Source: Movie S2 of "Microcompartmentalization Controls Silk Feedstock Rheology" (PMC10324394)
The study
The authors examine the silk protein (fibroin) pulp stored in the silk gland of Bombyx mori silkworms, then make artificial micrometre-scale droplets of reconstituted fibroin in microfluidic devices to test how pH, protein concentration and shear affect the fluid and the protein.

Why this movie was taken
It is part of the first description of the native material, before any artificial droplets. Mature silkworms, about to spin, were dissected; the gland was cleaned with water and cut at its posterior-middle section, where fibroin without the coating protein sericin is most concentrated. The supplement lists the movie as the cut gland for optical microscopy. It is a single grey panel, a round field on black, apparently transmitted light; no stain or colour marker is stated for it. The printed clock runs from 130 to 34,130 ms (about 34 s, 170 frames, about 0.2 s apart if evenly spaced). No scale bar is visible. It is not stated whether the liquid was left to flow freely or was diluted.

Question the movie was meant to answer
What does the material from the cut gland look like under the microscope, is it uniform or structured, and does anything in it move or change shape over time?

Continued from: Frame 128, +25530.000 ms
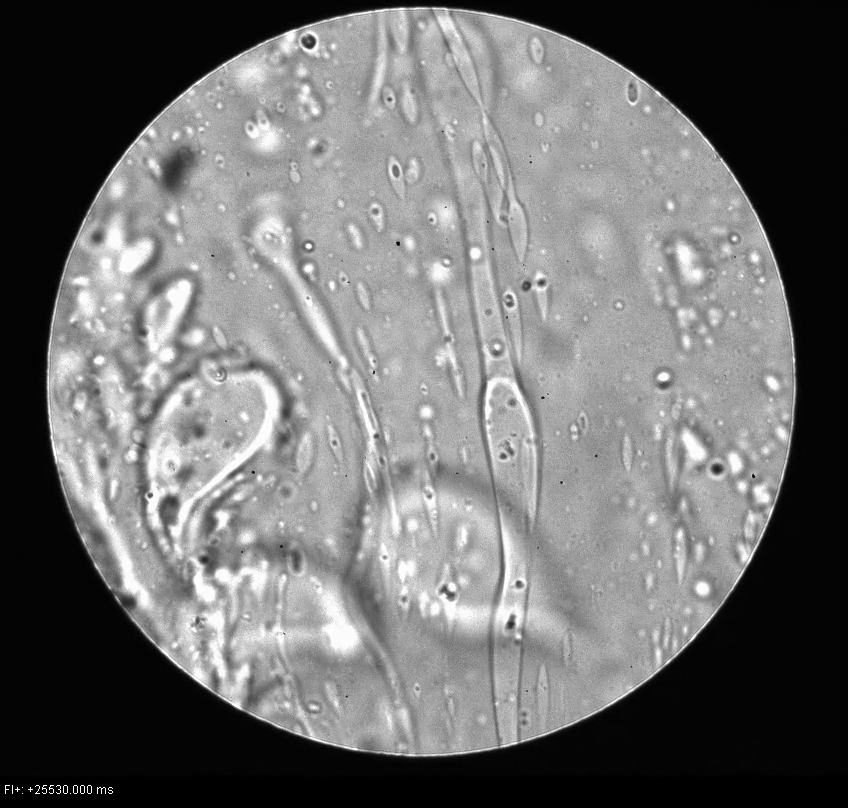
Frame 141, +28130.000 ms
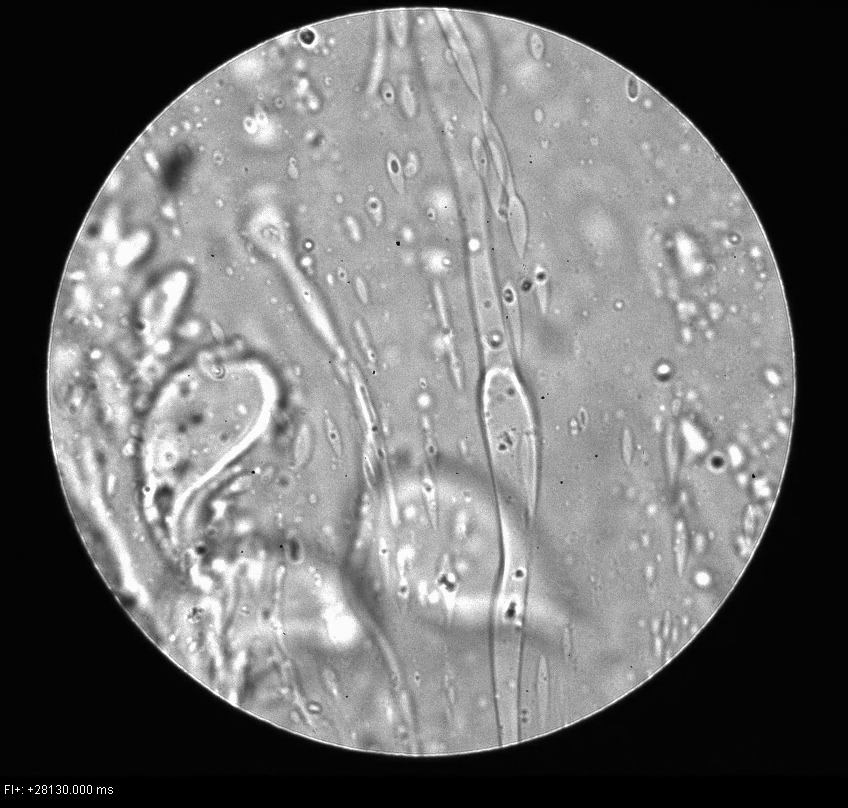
The pulp keeps creeping along its stretched axis at much the same pace 28 s in, so whatever drives it has run down little. Shear is clear beside the thick strand, where small globule-tipped spindles advance only about 0.6 times as far as the strand's own globules. The dark spot between them does not move at all. It is the spot that lay at the thinner strand's tip earlier, so the gap opening beside it records the globules' motion and not slow fluid. Several other sharp, tiny round bodies also stay exactly in place and say nothing about local flow speed.

Globules in the thick strand's trailing part again lead those near its upper end by about a quarter, as pulp still slows along the flow. The folded body's neck now advances no farther than its leading rim, so any further bending is too small to resolve. Its dark patch shrinks a little and does not darken, again favouring a depth or shape change over crowding.

The thread behind the bulb-ended strand's notch fades further, while spindles neither round up nor fuse, which still fits very viscous liquid or weak gel.

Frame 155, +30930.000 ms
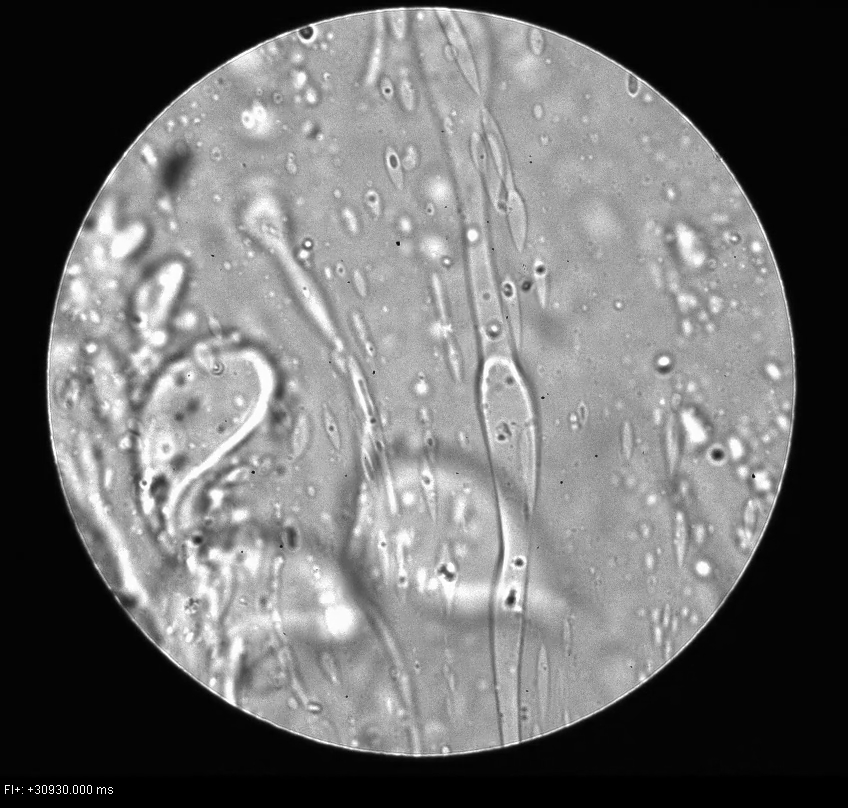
The pulp keeps creeping along its stretched axis at much the same pace 31 s in, with neighbouring layers still sliding past one another. Globules in the thick strand advance about 1.6 times as far as several nearby spindles. The lead of its trailing globules over those near the upper end is down to about a fifth, but pulp on the source side still moves about one and a half times as fast as pulp ahead, so the flow still slows as it spreads.

The large, defocused rounded body again overtakes the pointed spindle it overlaps, yet the spindle neither bends nor stretches. They are therefore probably separated in depth, and the rounded body's passage exerts no visible force on its neighbour.

The folded body is carried forward and outward, its neck advancing slightly less than its leading rim, so no further closing is seen. The bulbous end of the strand beside it looks more blurred and haloed, probably because it is changing depth rather than swelling. This strand narrows to a thin point at its notch, and the rod-bearing body behind it now stands out as a separate spindle. Spindles still do not round up, and nothing fuses, so very viscous liquid and weak gel remain indistinguishable.

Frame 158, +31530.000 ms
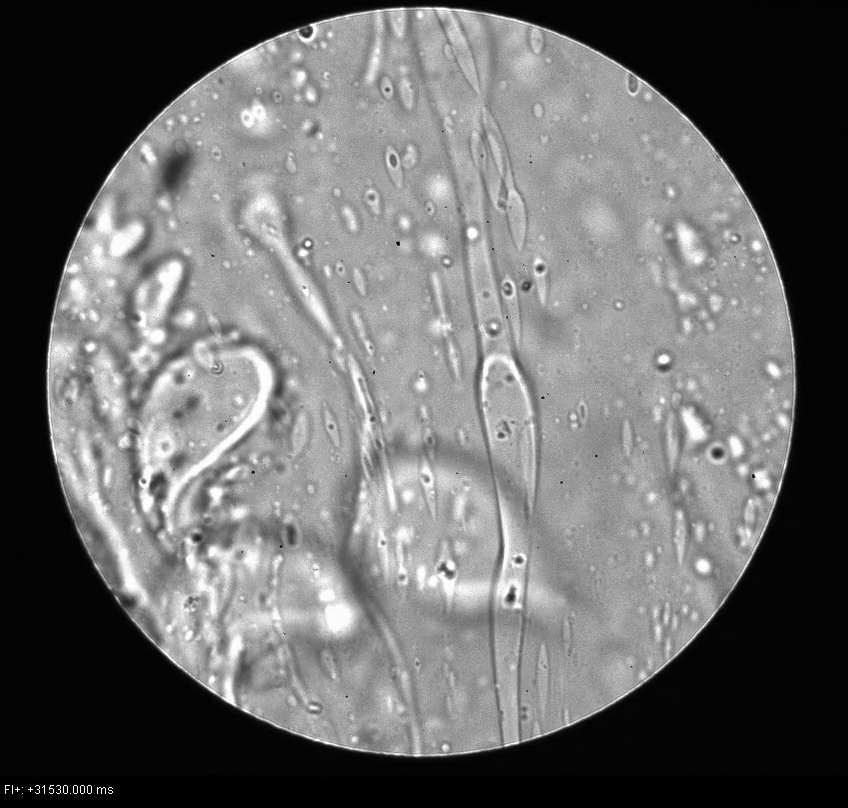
The pulp creeps a little further along its stretched axis in the 0.6 s since the last note, at an unchanged pace. Globules inside the thick strand and the large defocused rounded bodies edge forward together, smoothly and in the same direction as before, with no jump or reversal. The strand's globules travel about 1.7 times as far as the spindles beside them, and its trailing globule still leads slightly, so both the shear between layers and the slowing along the flow persist. The driving pressure or spreading has not stopped.

This interval is too short to test whether the folded body is still bending; its fold, neck and dark patch look essentially unchanged. The whole field dims slightly, which comes from the lighting or exposure and not from the pulp. Spindles, strands and enclosed globules also keep their outlines, with no fusion, beading or rounding. Shape stability over so short a time is expected of both a very viscous liquid and a weak gel, so it does not help tell them apart.

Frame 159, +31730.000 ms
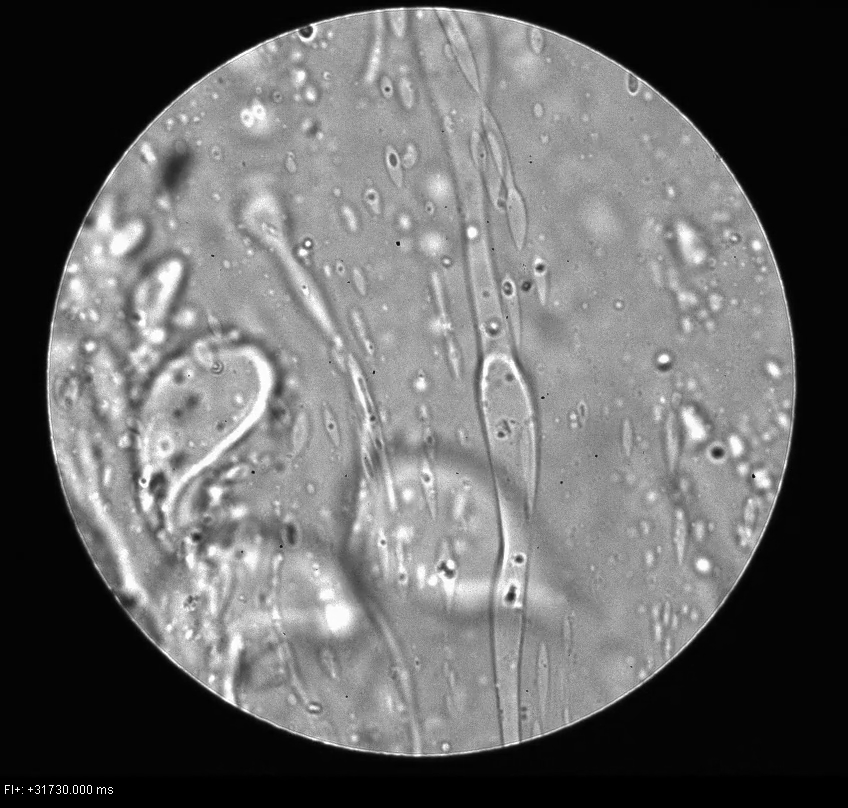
The pulp goes on creeping through this single 0.2 s step. The thick strand and its globules edge forward by about a thousandth of the field's width, a tiny shift but well above the scatter of the fixed specks, and nearly all the material across the field moves the same way. That matches the pace of earlier intervals, so the flow has not stopped. The spindles beside the strand advance less, about two thirds as far, as expected if layers are still sliding past one another. The material makes no sudden jump, recoil or snap here, as might happen if a strand broke or the folded body suddenly released stored tension.

The folded body's inner fold, narrow neck and dark patch keep their shape, and the spindles and small globules around it neither fuse nor round up. The field again dims evenly, which reflects the lighting or exposure. The step is too brief to show any shape change or to separate very viscous liquid from weak gel.

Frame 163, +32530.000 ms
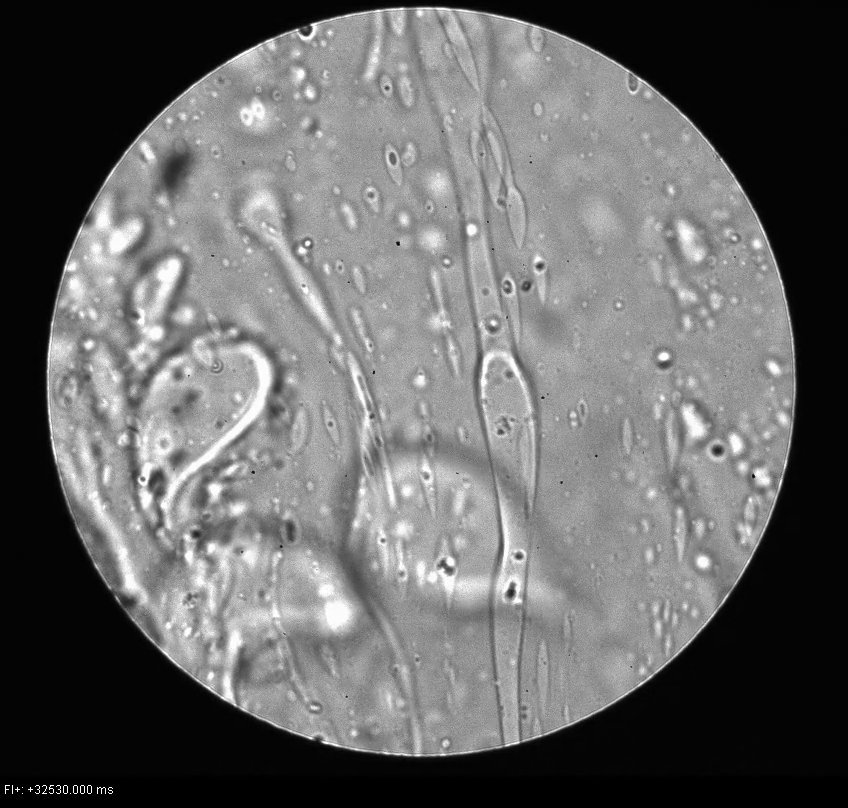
The pulp creeps a little further along its stretched axis over these 0.8 s, at about its earlier slow pace. The thick strand, the curved cap of its swelling and its enclosed globules edge forward together, gradually and without a jump. The small spindles beside the strand travel just over half as far, so neighbouring layers are still shearing past one another. The dark spot beside the strand does not move, but it has never moved with the pulp and is dirt or something stuck to the glass, so it is no evidence for shear.

The folded body and the defocused rounded bodies also advance slightly, with the fold and neck essentially unchanged in shape. The strands neither recoil nor bead up, and no spindle rounds up or fuses. Trailing globules in the thick strand still lead slightly, in keeping with slowing along the flow. Residual pressure or slow spreading probably still drives the creep, but so short an interval cannot separate very viscous liquid from weak gel.

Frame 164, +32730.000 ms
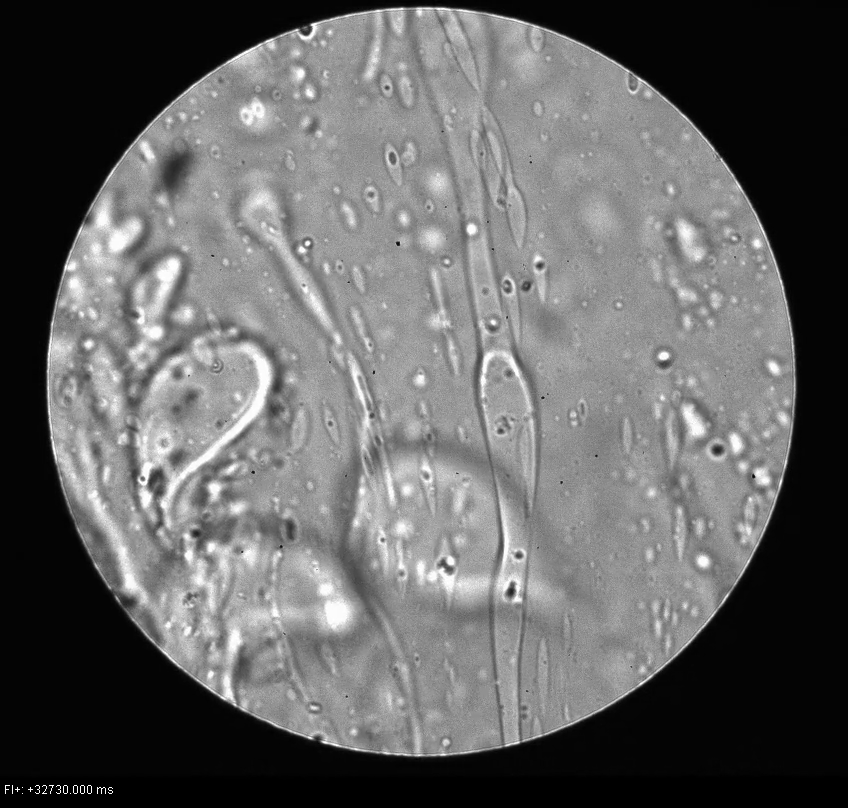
The pulp creeps on by a very small amount over this single 0.2 s step, at the same rate as over longer intervals. The thick strand and its globules advance by just under a thousandth of the field's width and the spindles beside it by about 0.6 of that, so the flow has not stopped and layers still slide past one another. The material does not jump or recoil, so no sudden release of stored tension is seen here.

Near the folded body, the fold, narrow neck and surrounding granular material keep their arrangement. A thin strand below them, dotted with small bright bodies and ending beside a globule, also keeps its outline. Its dotted look could be enclosed globules or an uneven width, but nothing shows it actively beading into droplets. Spindles neither fuse nor round up. The step is too short to show any shape change or to separate very viscous liquid from weak gel.

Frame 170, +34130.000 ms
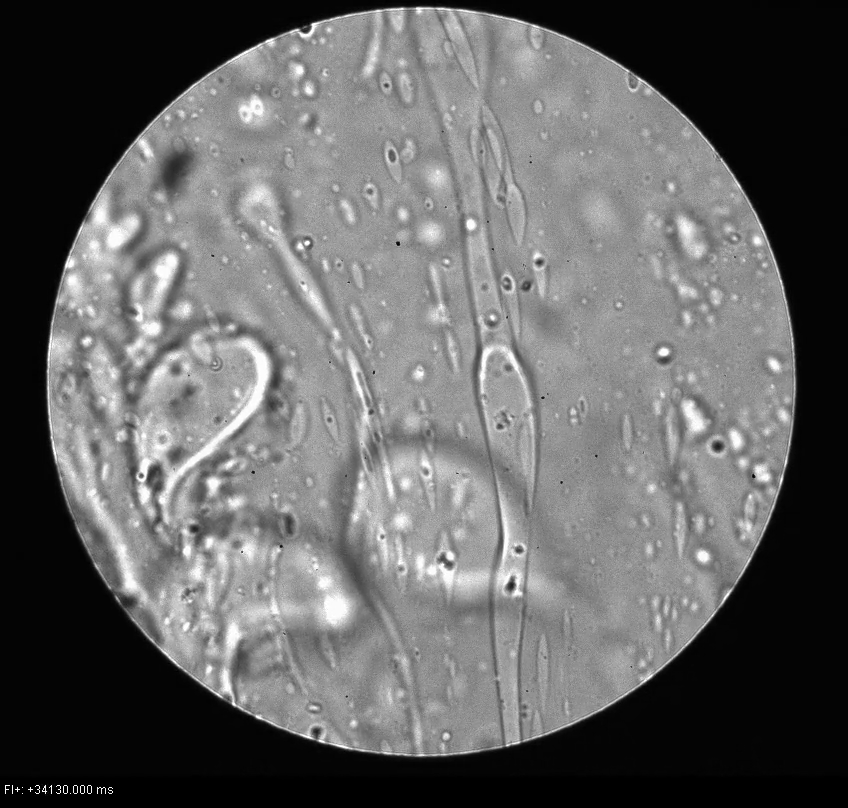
The pulp is still creeping along its stretched axis when the recording ends at 34 s, so the driving pressure or spreading has run down little. Over these 1.4 s the thick strand's globules and the cap of its swelling advance gradually, about 1.7 times as far as several small spindles nearby, so layers still slide past one another. Trailing globules in the strand lead those near its upper end by only about a tenth, but pulp on the source side still outruns pulp ahead. The folded body is carried forward and slightly outward, with no clear new bending. The bulb-ended strand beside it ends in a narrow, faint pinch; whether it has thinned, buckled or left focus there is unclear.

Overall, the movie shows structured material rather than uniform fluid: soft-looking strands, spindles and globules, probably stretched and aligned by flow. None is seen to fuse or round up, and none clearly breaks. That persistence fits a very viscous liquid with weak interfacial tension or a weak gel. Telling them apart, or confirming which bodies are fibroin, would need longer observation after flow stops and a protein-specific marker.

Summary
The silk gland's middle part is known to store fibroin as a dense, viscous protein solution that normally becomes fibre only after acidification, dehydration and shear in the narrower duct. Here the material released by cutting holds long strands, pointed spindles, small globules and a large folded body, already mostly aligned at 0.13 s. From then until 34.13 s it creeps along that axis, slowing overall by only about 6 percent. Globules in the thick strand travel about 1.7 times as far as small spindles beside it, so neighbouring layers shear past one another. Throughout, material on the source side moves about 1.5 to 1.7 times as fast as material ahead while the flanks drift apart, as expected of pulp that spreads after cutting.

The frames together also show slow shape changes. The thick strand's first and last globules draw about a tenth closer together, nearly all of it below the swelling, where the spacing falls by about a fifth. The swelling broadens by about a sixth and its cap closes on the globule ahead. The folded body bends, mostly between about 11 and 23 s, and its outer wall lags behind its leading rim. The bulb-ended strand beside it develops a notch from about 8 s that deepens into a narrow pinch. No body clearly fuses or breaks. This fits very viscous liquid or weak gel, and no conversion to fibre is seen.

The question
The movie answers partly. The material is clearly structured: the 0.13 s frame already shows strands, spindles, globules inside larger bodies, and a folded body. It also moves: comparing 0.13, 10.93, 23.13 and 34.13 s shows slow, sheared creep. Shape change is modest. The folded body bends, the thick strand shortens and its swelling widens, and one strand pinches, while most small spindles keep their form.

The movie cannot show which bodies are fibroin, sericin, lipid or gland debris, or whether they are liquid or gelled. Nor does it show how much structure existed inside the intact gland. In the study's companion recording of a cut gland (Movie S1), similar aligned strands and blunt-ended bodies stream between stationary gland walls and out of the opening. They are therefore already elongated on leaving the lumen, although the cut itself may have stretched them. That wall is dark and cellular, unlike the pale, globule-filled folded body here, which makes deformed pulp likelier than a scrap of wall.

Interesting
1. The strands may preserve an earlier stretch. The pulp shortens along the flow by about 0.36 percent per second and widens by about 0.29 percent per second, nearly balancing, so the present flow compresses the bodies lengthwise. Their elongation would then predate it, and the pinch in the bulb-ended strand could be buckling. Fairly sure of the compression, less of the buckling; differences in depth could contribute to both. Test: map velocity and strand shape in three dimensions from the moment of cutting.

2. The pointed spindles may have internal molecular order. In other systems, liquid-crystal droplets form spindles (tactoids), but flow-stretched gel looks similar. Low confidence. Test: use crossed polarisers, then stop the flow and see whether spindles round up.

3. Many spindles and strands enclose smaller, mostly round globules that travel with them, suggesting compartments within compartments. These could be dilute pockets, a second protein phase, or secretory granules. Sure of the association, unsure of identity, and overlap in depth explains some cases. Test: confocal imaging with fibroin and sericin antibodies and a lipid dye, plus Raman spectroscopy.

